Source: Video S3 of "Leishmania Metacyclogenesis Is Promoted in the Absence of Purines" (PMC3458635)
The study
The authors grow Leishmania promastigotes, the flagellated form that lives in the sand fly, and test how purines such as adenosine, and CGS 15943 (CGS), an antagonist of mammalian adenosine receptors, affect their growth and development.

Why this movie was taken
It shows the general aspect of a live Leishmania amazonensis culture treated with CGS; companion videos show cultures in medium alone and with the solvent DMSO. Parasites were started at 2×10^6 cells/ml in supplemented Grace's insect medium, pH 6.5. CGS (50 µM) was added after 48 hr of growth and the video was captured 24 hr later, at 72 hr. It is a single light-microscopy view with no fluorescent marker described; brown and grey tones are not a reporter. The video is described as lasting 10 seconds (251 frames). No clock or scale bar is visible in the first and last frames, and the magnification is not stated.

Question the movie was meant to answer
What do the promastigotes look like, and how do they move, after 24 hr with CGS?

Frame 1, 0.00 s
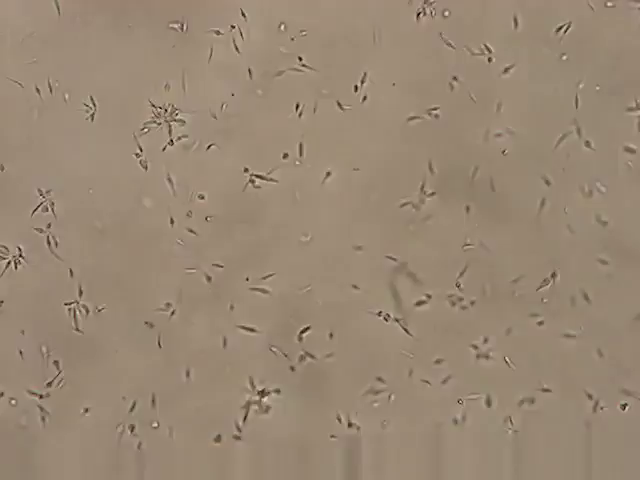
Leishmania promastigotes are single-celled parasites, each driven by one flagellum that emerges at the anterior end. In these cells the beat normally starts at the flagellar tip and pulls the body forward, while reversed, base-to-tip beats reorient it. Leishmania cannot make purines from scratch, so it depends on transporters and salvage enzymes to take up adenosine and related molecules. In the sand fly, dividing procyclic forms eventually give rise to slender, fast, infective metacyclics, and purine shortage is one reported trigger for that switch. CGS blocks mammalian adenosine receptors, but its target in the parasite is not evident here; the experiment asks whether it alters the parasites' form and swimming.

After 24 hr with CGS, the culture still holds many intact promastigotes. Most are spindle-shaped, ranging from slender to stout, with a minority of short or rounded cells, so the population looks mixed in stage or condition, although tilt and focus also change the apparent shape. Many cells are single, while others gather in small groups, some radiating from a common centre like the rosettes known from promastigote cultures, where cells typically associate by their flagella. Flagella are barely resolved, so metacyclics cannot be identified with confidence, and a still frame cannot show which cells are swimming.

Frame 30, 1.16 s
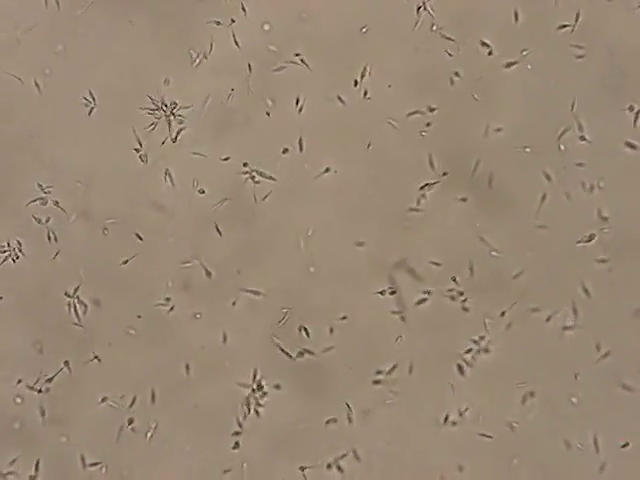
Many promastigotes are swimming under their own power, so 24 hr with CGS has not abolished motility. One slender cell beside the blurred debris glides about three body lengths in roughly a second and reaches a neighbouring cluster, while another covers nearly two and comes up against a small group. Other single cells hardly leave their places over the same time, and swimmers head in different directions, which argues against bulk flow. The swimmers' steady, lengthwise progress fits sustained tip-to-base flagellar beating, although the beat itself is not resolved.

The rosettes stay where they are while their member cells shift and change angle. Probably their flagella still beat, but with cells pointing in many directions and held together, the forces largely cancel. The stationary singles may be stuck to the surface, resting or impaired. Whether arriving swimmers attach or merely pass close is not yet clear, and only the control cultures could show whether CGS changes this mix.

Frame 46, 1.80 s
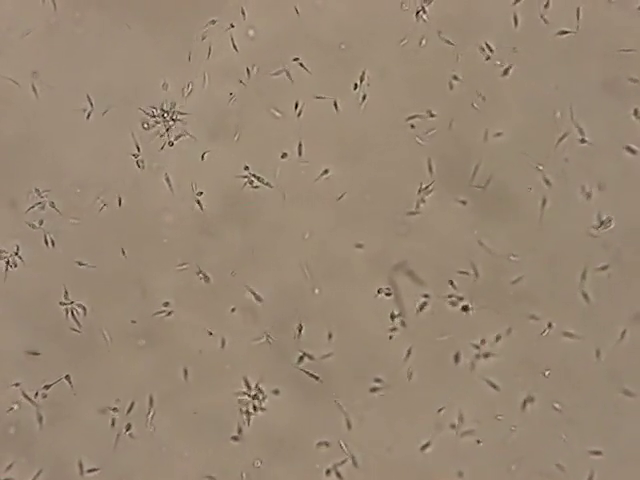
The promastigotes both join and leave neighbours within a fraction of a second, so the loose groups exchange members while the larger rosettes persist. One short cell swims steadily for roughly four of its body lengths in 0.6 s and ends among the small cells at the lower end of the debris, so vigorous swimming is not limited to slender forms. A long, slender cell lying against a small group instead slides along its own axis past that group by about one body length, which shows that contact need not lead to attachment.

The large rosette holds its place while its outer cells change angle, and a small fan of cells opens, leaving one cell lying apart. Probably flagellar entanglement or adhesion holds rosettes together, whereas many smaller groups are chance meetings; longer contact would be needed to tell. A fine thread from a dark cell beside the debris is probably its flagellum, but its beat is still unresolved.

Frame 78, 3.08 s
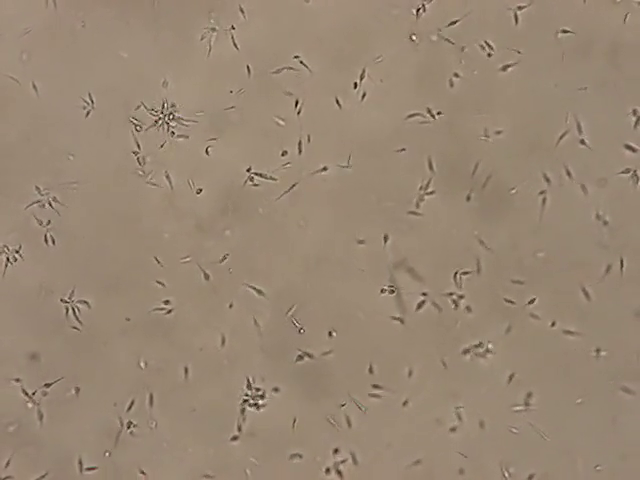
Contacts between promastigotes are still forming and breaking, and a small tangle divides. Near the right edge, two of its cells swing out together and travel side by side toward the margin, about two and a half body lengths in 1.1 s, while the remaining members and the neighbouring groups stay put, so local flow is unlikely. The departing pair's flagellar forces probably point much the same way, whereas those of the cells left behind cancel or meet an attachment. Cells can therefore travel while still in contact, which qualifies my earlier account.

Below and to the right of the debris, scattered small cells draw together early and remain grouped. A bright, rounded cell then glides into them over about a second. Being rounded evidently does not prevent travel, although its flagellum is unresolved and its viability unknown. Nearby, a dark cell parts from its partner after a fine thread, probably a flagellum, briefly links them.

The cells at the debris's lower end largely disperse, supporting temporary encounters there, while the big rosette persists. Whether CGS affects this exchange still needs the controls.

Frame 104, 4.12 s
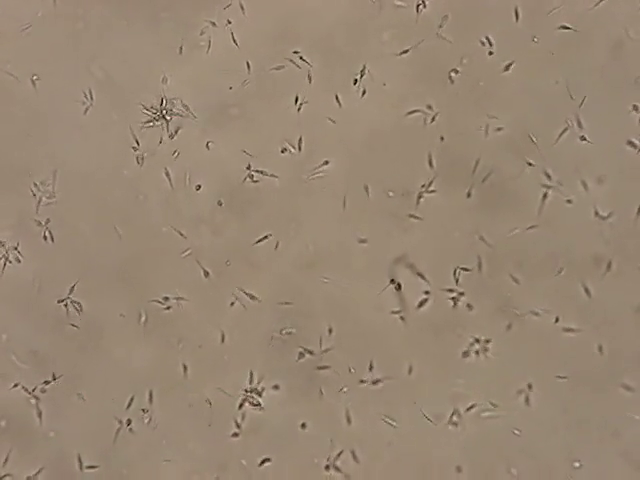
Promastigotes keep swimming out of contacts as well as into them. Below and left of the debris, one of two parallel cells slides away at a steady pace, covering roughly three body lengths in a second and ending beside another small group, while its partner stays and gains a new neighbour. A short cell above the debris swims clear over a similar distance. A small bright, rounded body also separates from a stationary dark cell; it may be a swimmer seen end-on, or a rounded cell, so its health cannot be judged.

At the debris, a pair of dark, rounded cells swivels in place and a fine thread, probably a flagellum, comes into view. Its beat may supply the turning force while adhesion prevents travel.

The rosettes persist but are not rigid: near the left margin one rearranges and turns paler while its neighbour stays sharp, suggesting that it rolls out of focus as unbalanced flagellar forces act on it. At lower right, several swimmers converge into a fan, too recently to call it attachment.

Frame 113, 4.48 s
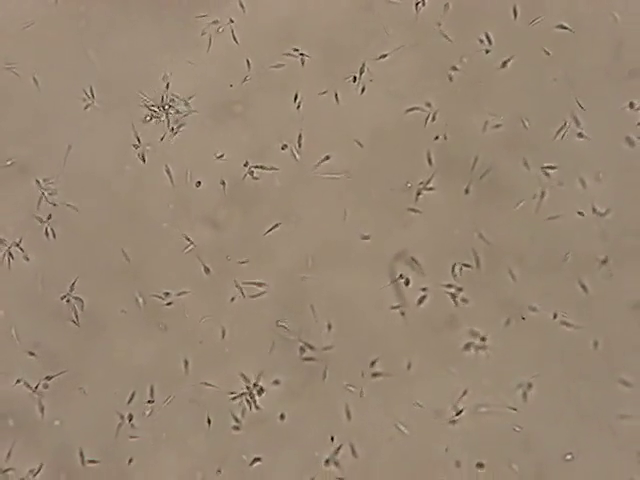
The promastigotes steer as well as swim. A short cell below and right of the long, nearly stationary spindle follows a smooth curve, covering about three body lengths in 0.36 s while its body turns with its path. A gradually biased flagellar waveform could produce this; an abrupt switch to base-to-tip beating would more likely stop or tumble the cell.

Encounters have different outcomes. Left of the debris, a slender cell reaches the end of a grouped cell within about 0.1 s, stays in contact, then ends up nearly parallel to it. Near the lower rosette, a trio comes apart as one small cell moves away, and the recent fan at lower right has already rearranged.

The lower rosette splays its outer cells without travelling. The left-margin rosette regains sharp contrast, supporting reversible rolling through focus, while a slender cell slides out along its own axis. Rosette cells therefore need not be permanently bound, although whether this one was attached or merely overlapping is unclear.

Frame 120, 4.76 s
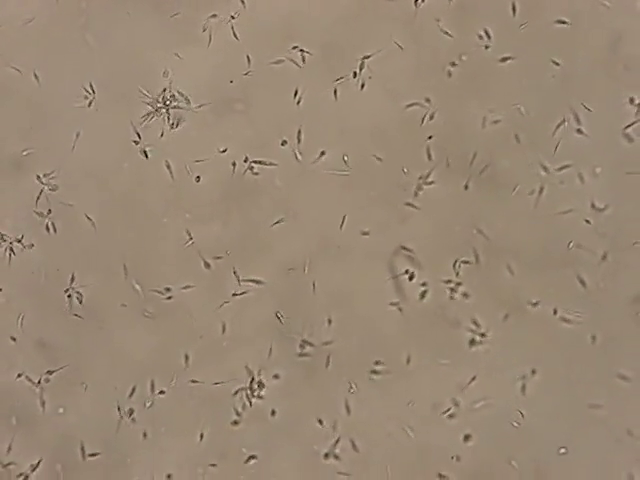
Many promastigotes are swimming in three dimensions, so a cell's outline partly reflects its tilt and depth. Right of the long spindle, a pale cell sharpens into a dark, slender one within about 0.2 s while advancing less than a body length. The spindle itself loses contrast and looks shorter as it shifts along its axis, probably tilting out of focus; my "nearly stationary" label no longer fits. A single short or pale outline is therefore weak evidence of damage.

Lengthwise travel continues. Left of the debris, a slender cell moves steadily upward by over a body length, and a short dark cell near the lower edge covers about two, both consistent with sustained flagellar thrust.

The slender cell that had settled parallel to its grouped neighbour pivots and slides partly away, so that alignment was transient. The lower rosette draws its splayed cells into a narrower bundle without travelling, but it loses a cell or an overlapping neighbour: a slender cell slides out of its left rim and moves off by more than a body length, broad end first, trailing a fine thread back toward the rosette. Another slender cell ahead of it also recedes. Rosette contact can therefore end in a fraction of a second.

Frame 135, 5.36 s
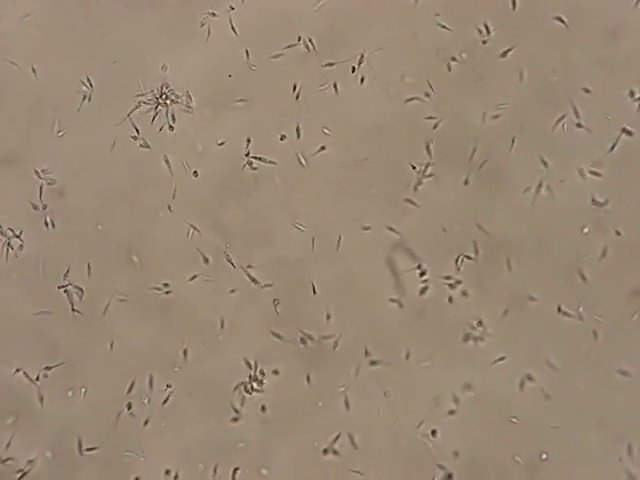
Opposing swimmers show again that each promastigote supplies its own thrust. Midway between the long-spindle group and the debris, one slender cell advances steadily by about three body lengths in 0.6 s. A pale neighbour moves the opposite way, darkening as it comes into focus. They pass without joining, which local flow could not explain.

Group membership keeps changing. Above and right of the lower rosette, one cell slides about a body length out of a loose cluster. Nearby, a member of a close pair pivots nearly upright beside its partner, probably driven by a beat that turns a cell held at one end. A pale cell also meets the end of a stationary dark cell and stays close.

At the debris, the dark rounded cells edge into line with a neighbour while their fine thread points away from the movement. If that is a flagellum, simple tip-to-base pulling does not fit; base-to-tip beating or passive pushing might. Both rosettes hold position while their outer cells rearrange.

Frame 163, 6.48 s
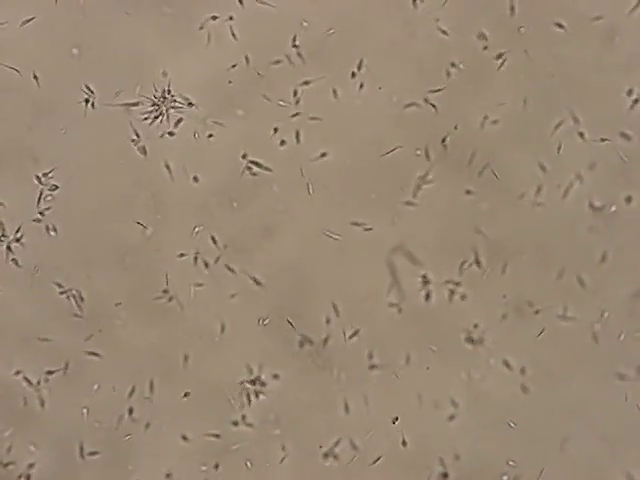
The promastigotes meet groups with different outcomes, probably depending on whether flagella or bodies catch or just overlap at different depths. Left of the debris, a slender cell approaches a loose group from below, crosses it within about 0.5 s and slides out lengthwise on the far side. A dark cell swimming down from above passes a stationary neighbour, then slows sharply as it reaches the same group. It may have been caught, or its beat may have weakened. Behind it another cell covers about four body lengths in 1.1 s, so thrust can be sustained 24 hr after CGS.

Above them, a slender cell slides along a nearly fixed partner and past it without stopping. A bright double body turns while drifting slowly; it could be a dividing cell or two rounded ones.

The upper rosette stays anchored as its cells splay and a slender arm comes to project sideways. At the debris, the dark cells barely travel while their thread fades, so my base-to-tip pushing idea gains no support.

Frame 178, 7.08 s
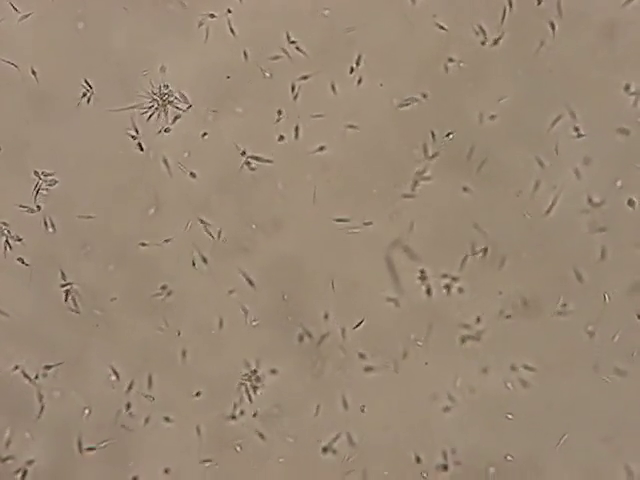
Individual promastigotes keep swimming out of loose groups. From the group left of the debris, the leftmost dark cell slides away over more than two body lengths with a fine thread trailing behind. The thread keeps pace with the body for about half a second and is roughly twice its length, so it belongs to this cell rather than to a neighbour. If it is the flagellum, the cell is travelling body-first; if it is a drawn-out posterior, an unresolved flagellum is pulling in front. A slender cell farther left swims away for about three body lengths, consistent with sustained thrust.

Beside that group, a pale swimmer comes up to a nearly stationary pale cell, overlaps it so that the two briefly look like one bright double body, then slips off and swims on. They arrived separately, so this is a chance meeting, not a dividing cell coming apart.

Right of the upper rosette, a slender cell comes into focus and swims into the group of stout spindles. The rosette stays anchored and keeps its slender side arm, while members of the group below it alternate between sharp and pale, probably rolling or tilting through focus.

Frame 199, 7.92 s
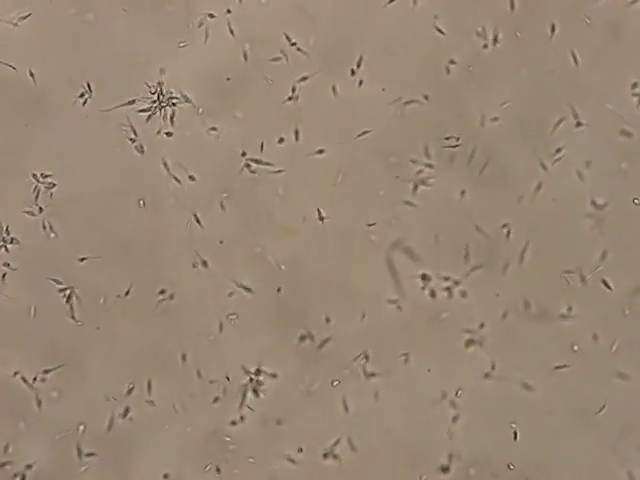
The promastigotes meet, part and find new neighbours within a second. Left of the debris, the thread-trailing cell is still swimming when a second cell touches the tip of its thread; they separate by about 0.3 s. The first continues steadily left for over five lengths of its short body, while the other heads down and left. Both lead with the broad body and trail a thread. The first cell's thread bends at the contact and kinks again later but is otherwise nearly straight. In other Leishmania work, the base-to-tip beat is a slow, asymmetric stroke of about 5 Hz that turns the cell, while the tip-to-base beat runs at 20-25 Hz (PMC7595685), too fast to follow here. Long straight runs without repeated side-to-side sweeps therefore give little support to base-to-tip propulsion; a pulling flagellum blurred in front remains possible, and polarity is unresolved.

Nearby, a slender cell leaves its loose group, glides up about three body lengths and ends tip to tip with a nearly stationary cell. At lower left, the lowest member of a Y-shaped group starts slowly, then slides off lengthwise while the rest stay, so that cell was not firmly bound.

The upper rosette holds its place while its spread of thin cells becomes more compact and its side arm persists. Vigorous exchange continues, but without controls it cannot be credited to CGS.

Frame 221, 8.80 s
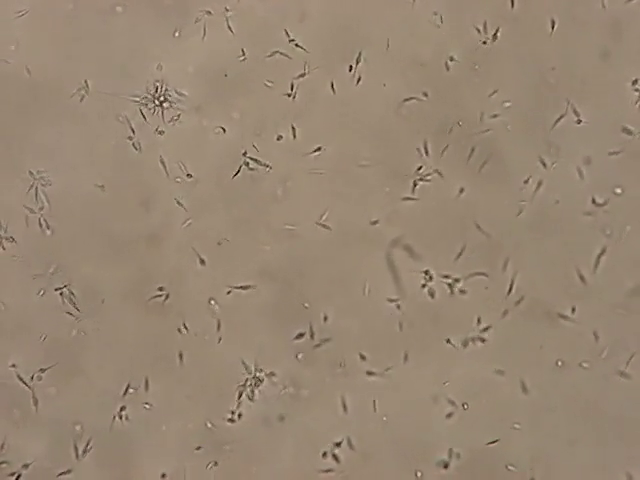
Promastigotes keep swimming while the rosettes stay anchored. Well to the left of the debris, the same thread-trailing cell as before is still advancing broad end first, about four lengths of its short body in 0.9 s; it curves downward, crosses a pale neighbour without stopping, then loses contrast. Its companion also continues down and left. These are therefore the same one or two cells holding a direction for seconds, not additional cases, and whether the thread is a flagellum or a posterior end remains open.

Below the upper rosette, a dark slender cell, probably from an end-to-end pair, glides upward about two body lengths in the last 0.4 s and stops short of the rosette's edge. Whether it will attach is unknown. A small rounded cell nearby hardly travels.

The rosette becomes more evenly radial as its side arm swings and thins to a thread, perhaps exposing a flagellum. Several left-hand groups pale together while cells near the debris sharpen, so this paling is a focus shift; the earlier paling of a single left-margin rosette, with its neighbours still sharp, fits local rolling better.

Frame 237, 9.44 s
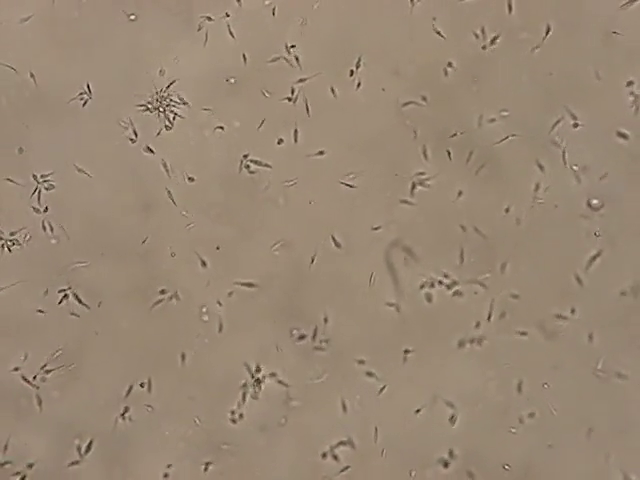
The promastigotes are still parting and travelling under their own thrust. Near the left margin, two crossed pale cells separate in opposite directions by a body length or more. One is the thread-trailing swimmer, which nearly reaches the margin with its body still leading; the crossing was brief contact or mere overlap at different depths. A slender cell also moves up along the side of the left-margin group and draws away from it. Below the upper rosette, the stout lowest member of a small group turns and slips clear in the last 0.2 s.

The rosette stays anchored, but its long side arm disappears by about 9.2 s, so it was probably a flagellum or thin cell that swung away or left focus. The cell approaching from below reaches the rim and is lost among its members. From 9.24 s a slender cell slides along the upper rim and starts to move off; it may be the same cell skirting the rosette, which would mean that it never attached.

Left-hand groups regain contrast together as cells near the debris soften, again a focus change. Nearby, a short pale cell resolves as slender while advancing about one body length, so its earlier stubby outline did not show damage. Motility clearly persists after CGS, but its normality needs the controls.

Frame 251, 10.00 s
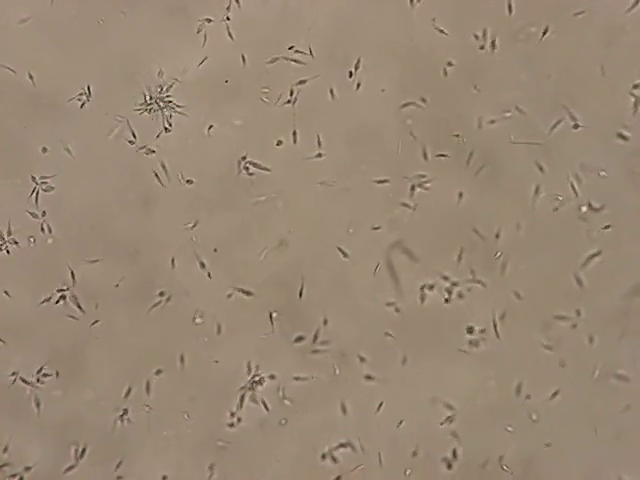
The promastigotes are still exchanging partners in the last half second. A slender cell that had been sliding along the upper rosette's rim swims clear, about three body lengths in 0.5 s, while the rosette stays in place. Contact with a large rosette can therefore be temporary, though whether this cell was ever attached is unknown.

Left of the debris, a slender cell travels steadily downward by over a body length, leading with its broad end and trailing a fine thread. It is a separate example of broad-end-first travel, but the thread could again be a flagellum or a drawn-out posterior. Near the debris's lower end, a T-shaped pair parts in opposite directions, while farther left a bright rounded body and a slender cell come together.

Right of the upper rosette, a cell that barely moves shows a fine thread, longer than its body, reaching the group above. This is probably its flagellum coming into focus, and supports a flagellar link that holds the cell without travel. Below the rosette, a slender cell swims up and ends side by side with a nearly stationary one.

After 24 hr with CGS, the culture holds motile, varied promastigotes and persistent rosettes; only the controls can show what CGS changed.

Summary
Each promastigote swims with its own flagellum, normally pulled by a tip-to-base beat; cells that catch on each other or on a surface lose travel. Throughout the 10 s, about one tracked cell in five swims along a directed path, slender and short cells alike, in different directions and often at four or more body lengths per second. From about 1.2 s, cells join, pass and leave small groups. Two cells leave a tangle together by 3.08 s, one cell steers along a curve by 4.48 s, and opposing swimmers pass by 5.36 s, which local flow cannot explain. From about 6.5 s, one cell swims broad end first for nearly 3 s, trailing a thread; at least two others look similar.

The upper and lower rosettes keep their places from 0 to 10.00 s while their cells splay, swing and bunch. Probably adhesion or entangled flagella hold them while opposing thrusts cancel, but single cells slide out from their rims (4.48–4.76 and 9.24–9.84 s). Other single cells hardly move. Tilt, depth, scene drift and a focus change alter many outlines, and the beat is too fast to resolve at this frame rate.

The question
After 24 hr with CGS, promastigotes are mixed in form: slender to stout spindles with short or rounded cells, singly, in small groups or in rosettes (0.00, 5.36 and 10.00 s). Many swim vigorously, while others stay in place (1.16–1.80, 4.48–5.36 and 7.92–10.00 s). CGS has not abolished motility.

The two companion movies make this look different from untreated cultures. In medium alone and with DMSO, most cells are longer, thinner spindles, no large radial rosette is evident in the fields viewed, and only about 2–5% of tracked cells swim along a directed path, against about 16–24% with CGS. Median body outline is roughly a quarter shorter with CGS, and swimmers are about 1.4 times faster. Medium and DMSO look alike, so the solvent does not explain the difference. The blurred hook-shaped debris recurs in all three movies, so it is not a product of the culture. This is one field per condition, with no scale or replicate, so it is an association. Flagellar length, division and metacyclic identity cannot be judged reliably.

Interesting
1. Shorter, faster cells recall metacyclics: in L. mexicana these have 8–10 µm bodies, against 10–12 µm in procyclics, and swim faster, 29.5 against 18.3 µm/s (PMC8238501). Confidence is low to moderate, because the CGS culture also has more stout and rounded cells and no stage marker. Purine starvation instead elongates L. donovani (PMC3937319), so simple purine deprivation fits the shortening less well. Stage markers such as SHERP, and replicate fields with a scale, would test this.

2. Some cells swim broad end first, trailing a thread (4.48–10.00 s). The thread stays mostly straight, without the slow sweeping of a base-to-tip beat, so a blurred pulling flagellum in front is at least as likely as reversed beating. Confidence is low. High-speed imaging with a flagellar marker would show polarity and wave direction.

3. Rosettes persist while small groups exchange members within a second. Rosette cells may share specific adhesion or tangled flagella, or be incompletely separated sisters. Some single cells also hold position: one right of the upper rosette shows a long thread reaching the group above at 10.00 s, which makes a flagellar tether plausible. Mixing two differently labelled lines, with flagellar labelling, would separate sister clusters from aggregation.

